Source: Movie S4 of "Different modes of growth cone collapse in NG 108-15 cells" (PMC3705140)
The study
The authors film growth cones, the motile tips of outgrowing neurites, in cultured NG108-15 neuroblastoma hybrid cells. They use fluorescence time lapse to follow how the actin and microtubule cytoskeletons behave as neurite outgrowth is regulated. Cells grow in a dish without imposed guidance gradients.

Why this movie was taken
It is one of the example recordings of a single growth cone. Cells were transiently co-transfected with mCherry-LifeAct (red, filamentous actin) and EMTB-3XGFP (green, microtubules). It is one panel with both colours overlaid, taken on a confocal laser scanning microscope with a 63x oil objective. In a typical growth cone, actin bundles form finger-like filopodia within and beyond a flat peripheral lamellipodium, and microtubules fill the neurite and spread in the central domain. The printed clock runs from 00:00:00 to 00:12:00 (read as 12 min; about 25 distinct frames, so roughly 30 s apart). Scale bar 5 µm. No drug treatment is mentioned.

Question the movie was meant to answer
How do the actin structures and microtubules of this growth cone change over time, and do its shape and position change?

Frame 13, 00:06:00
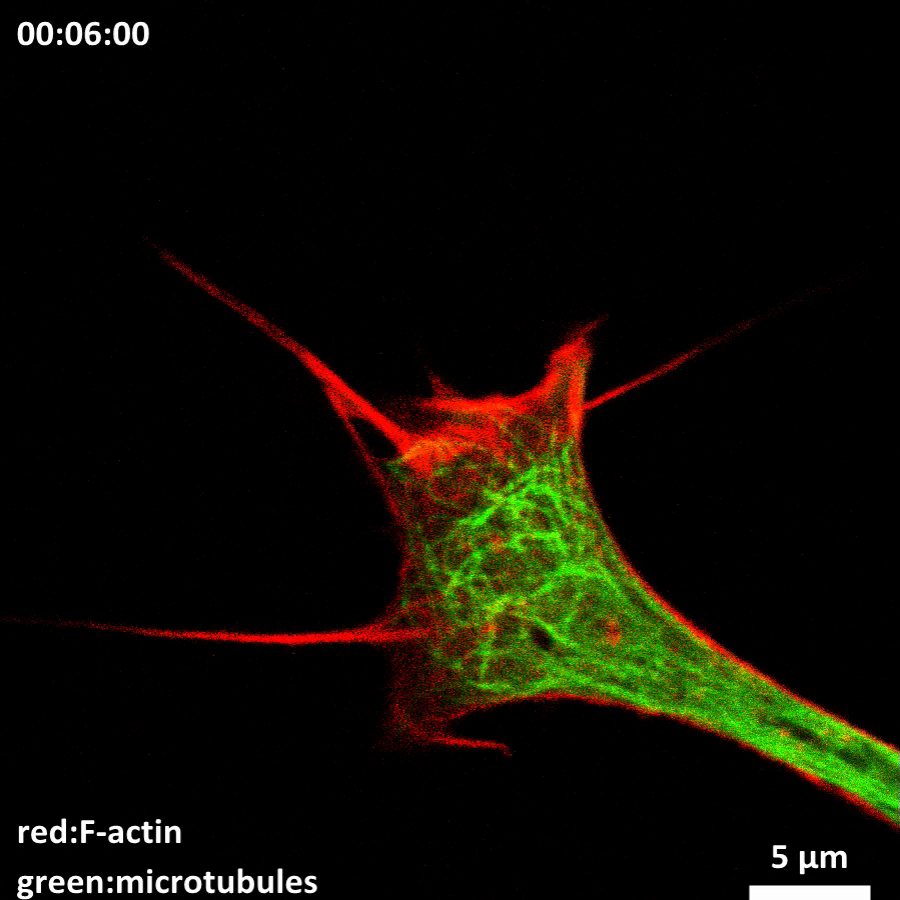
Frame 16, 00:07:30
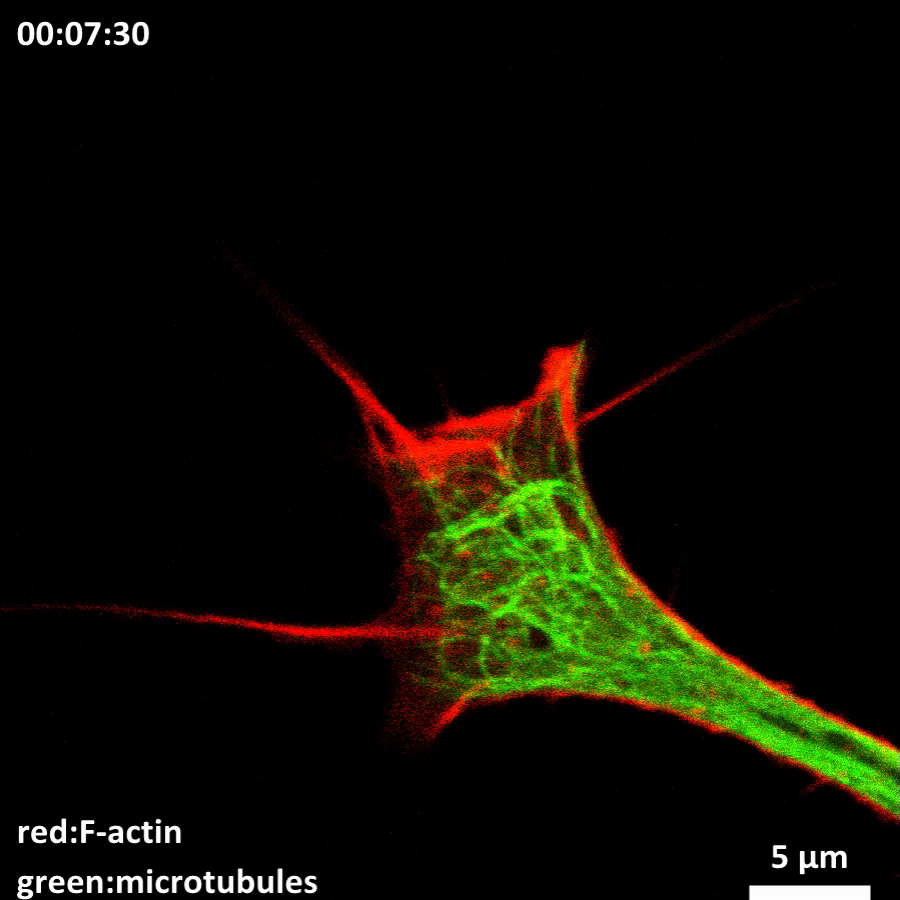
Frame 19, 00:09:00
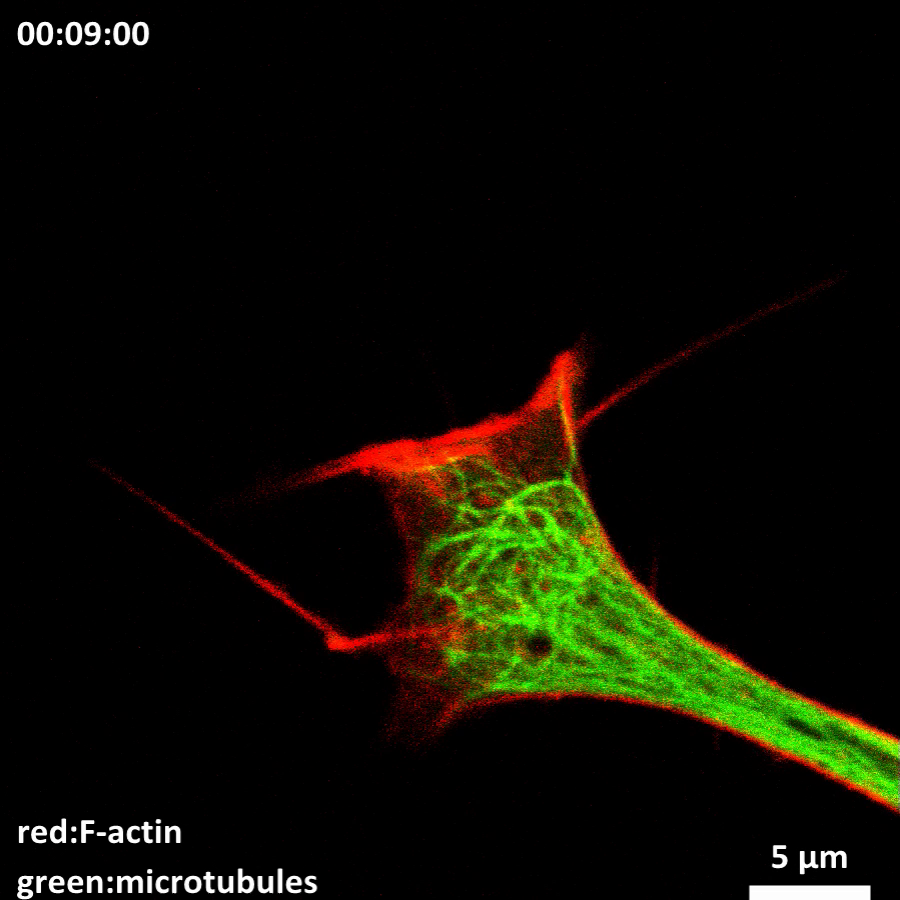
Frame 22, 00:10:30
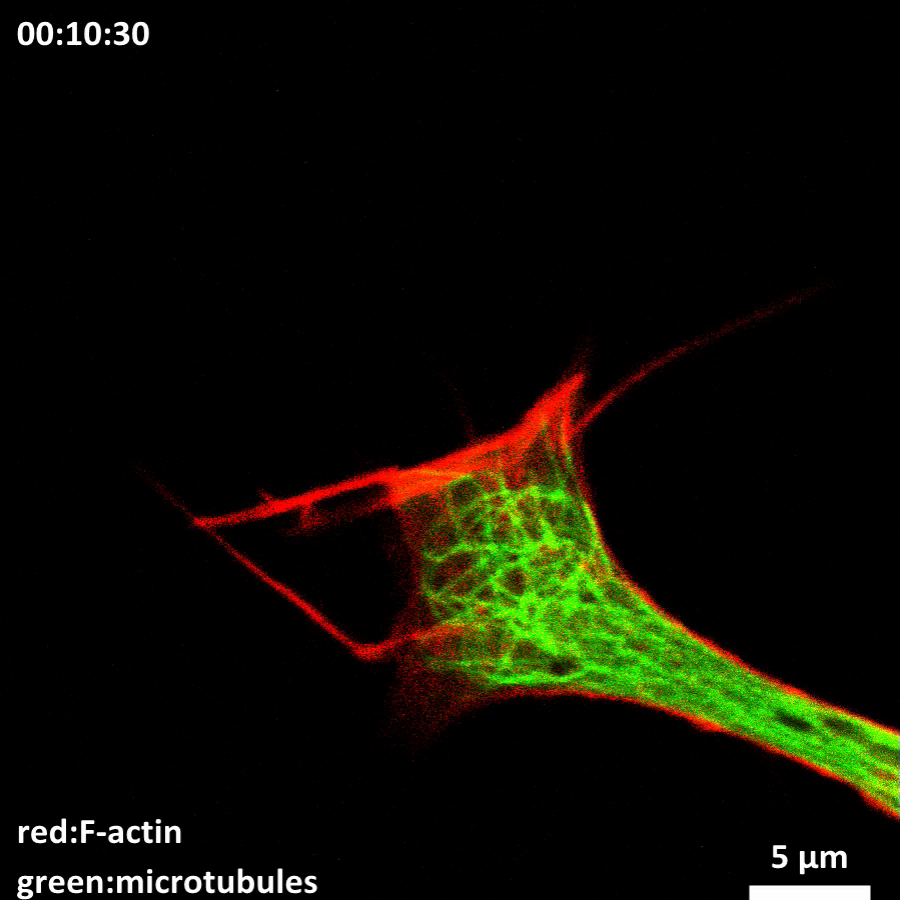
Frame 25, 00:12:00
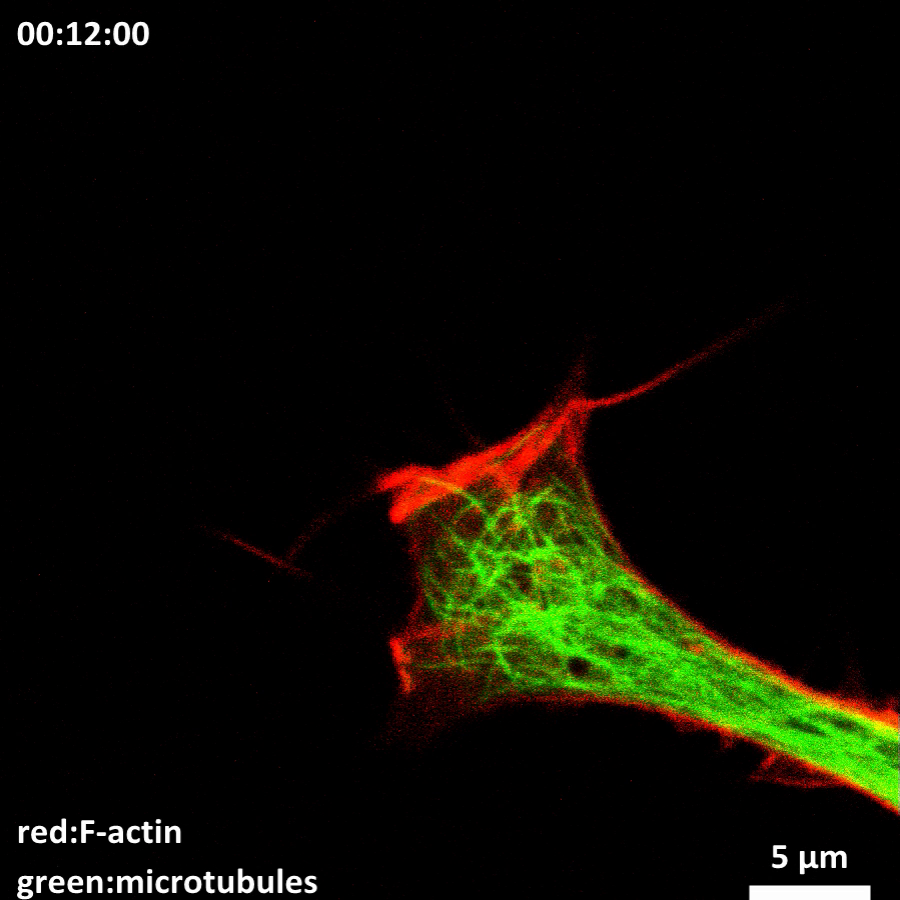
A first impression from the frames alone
Two actin protrusions meet, form a closed triangle, then most of it is lost between two frames while a thin tether remains. Seen: the left bundle reaches the outer limb of the basal filopodium by frame 21 and stays in contact through frame 23. At frame 24 most of both limbs has gone, leaving a forked stub, a short bar at the old kink and an outer remnant. A faint strand links the stub to the remnant, straight at frame 24 and curved at frame 25. Inference: a real filopodium-filopodium attachment may have loaded the structure until an adhesion, bundle or kink failed. The straight-to-slack tether suggests tension that was then lost. Rapid depolymerisation or lifting out of focus remain possible.

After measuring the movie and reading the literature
Two nerve-tip fingers touch, then drop from view
In one collapsing nerve growth tip, two actin-filled fingers meet and appear to stay joined while drawn inward; most of their visible length then vanishes between two frames, and moving out of the thin focal plane explains this better than snapping under tension, though the film cannot settle it.

This growth cone undergoes what its authors call fold collapse: the lamellipodium goes, and filopodia merge, kink and fold onto a central domain that stays spread. The deciding tests for what follows, a z-stack, a membrane marker and faster frames, do not exist for this film.

Seen: two protrusions on the left meet by frame 21 and enclose a triangle through frame 23. Between frames 23 and 24 the red signal beyond the left margin drops 85%, while the central domain changes about 4%. Stub, bar, remnant and faint strand are left. This is one event in one growth cone.

Attachment is likely but inferred. From frame 22 to 25 the junction travels 3.8 µm with the outer segment, and the strand still ends on the remnant. Against it, the distance from junction to visible tip is not constant: 5.0, 3.4, 3.5, 4.4 and 3.9 µm, and an automatic measure falls steadily from 5.5 to 3.9. Sliding contact is possible.

Breakage under tension is poorly supported. The outer segment was drifting inward at about 12 µm length before and during contact, so its tip was apparently not anchored. The strand's arc/chord ratio is 1.03 in both frames, so the straight-to-slack change is not shown. Of two triangles found, this one was lost and one in movie S5 was kept in all 21 frames viewed.

Moving out of focus fits best, at about 60%. The outer segment dims and widens at frames 22-23, then returns bright and narrow. Two other losses happened without such contact: the upper bundle earlier in this film and a kinked filopodium in S5, whose outer part returned while the cell body stayed steady. The authors note bending out of the plane in S5. Against this, the lost limb does not return here, nor does the proximal limb in S5; the upper bundle also rotated and may have regrown; the strand is hardly wider than the bundle was before; and the outer stretches compared may not be the same material. Severing or disassembly could therefore contribute.

Merging, kinking and folding are in the source paper. Filopodial adhesion, kinking and breaking, 3D sweeping and triangular axon loops are known. What is left is a single travelling contact between two filopodia of one collapsing growth cone: a small addition, with its cause untested.

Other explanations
1. Tension-driven failure of adhesion, bundle or kink (about 15%). For: loss in one interval, retracted stub, bar at the kink. Against: the outer segment drifted inward at about 12 µm length from f18 to f23, so its tip was apparently not anchored; 1 of 2 triangles (S5) did not fail while filmed; 2 losses occurred without contact; no straight-to-slack change measured.
2. Actin severing or disassembly, membrane left as strand (about 20%). For: kinks, limb not returning here or in S5; gelsolin suggested by the paper; kinking and breaking known in growth cones. Against: recovery of the outer segment's brightness and width. May act together with lifting.
3. Crossing at different heights without attachment (about 30%, separate question from the loss). For: junction-to-tip distance not constant. Against: junction moves with the segment; strand ends on the remnant.
4. Bleaching, saturation, splice or whole-field focus jump (under 3%). Against: stable C-domain and background.

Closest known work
Nearest: PMC3705140 (opened; source): merging, kinking, folding and bending out of plane. Left as new: one filopodium-filopodium junction that travels, and its loss from view.
PMC3788765 (opened, passages): transient adhesive dendritic filopodia-filopodia contacts with ZO-1, nectin and cadherin components. Differs: hippocampal dendrites, 30 min frames in the figure read, no growth-cone collapse.
PMC9068697 (opened, passages): kinking and breaking of growth-cone filopodia at cofilactin. Differs: no mutual contact in the passages read.
PMC8960877 (opened, passages): filopodia sweep, twist and buckle in 3D. Differs: other cells, no mutual contact in the passages read.
PMC5478281 (opened, passages): axon shafts zipper into triangular loops under tension and adhesion. Differs: axons rather than filopodia.
PMC5736583 (abstract only): 3D helical motion of neuronal growth-cone filopodia.

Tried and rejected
Bleaching, field-wide focus jump and duplicated frames as cause of the loss: rejected. Automatic branch detector: unreliable in f22-23, reported anyway. First strand path gave ratios 1.013 and 1.009 and seemed to cut the arch in f25; a ridge tracer replaced it and also showed no increase in curvature. One strand width bin (0.25±0.21 µm, f24) is too faint to use. Searches found no report of contact-then-loss between filopodia of one collapsing growth cone, but cover titles and abstracts of open papers only.

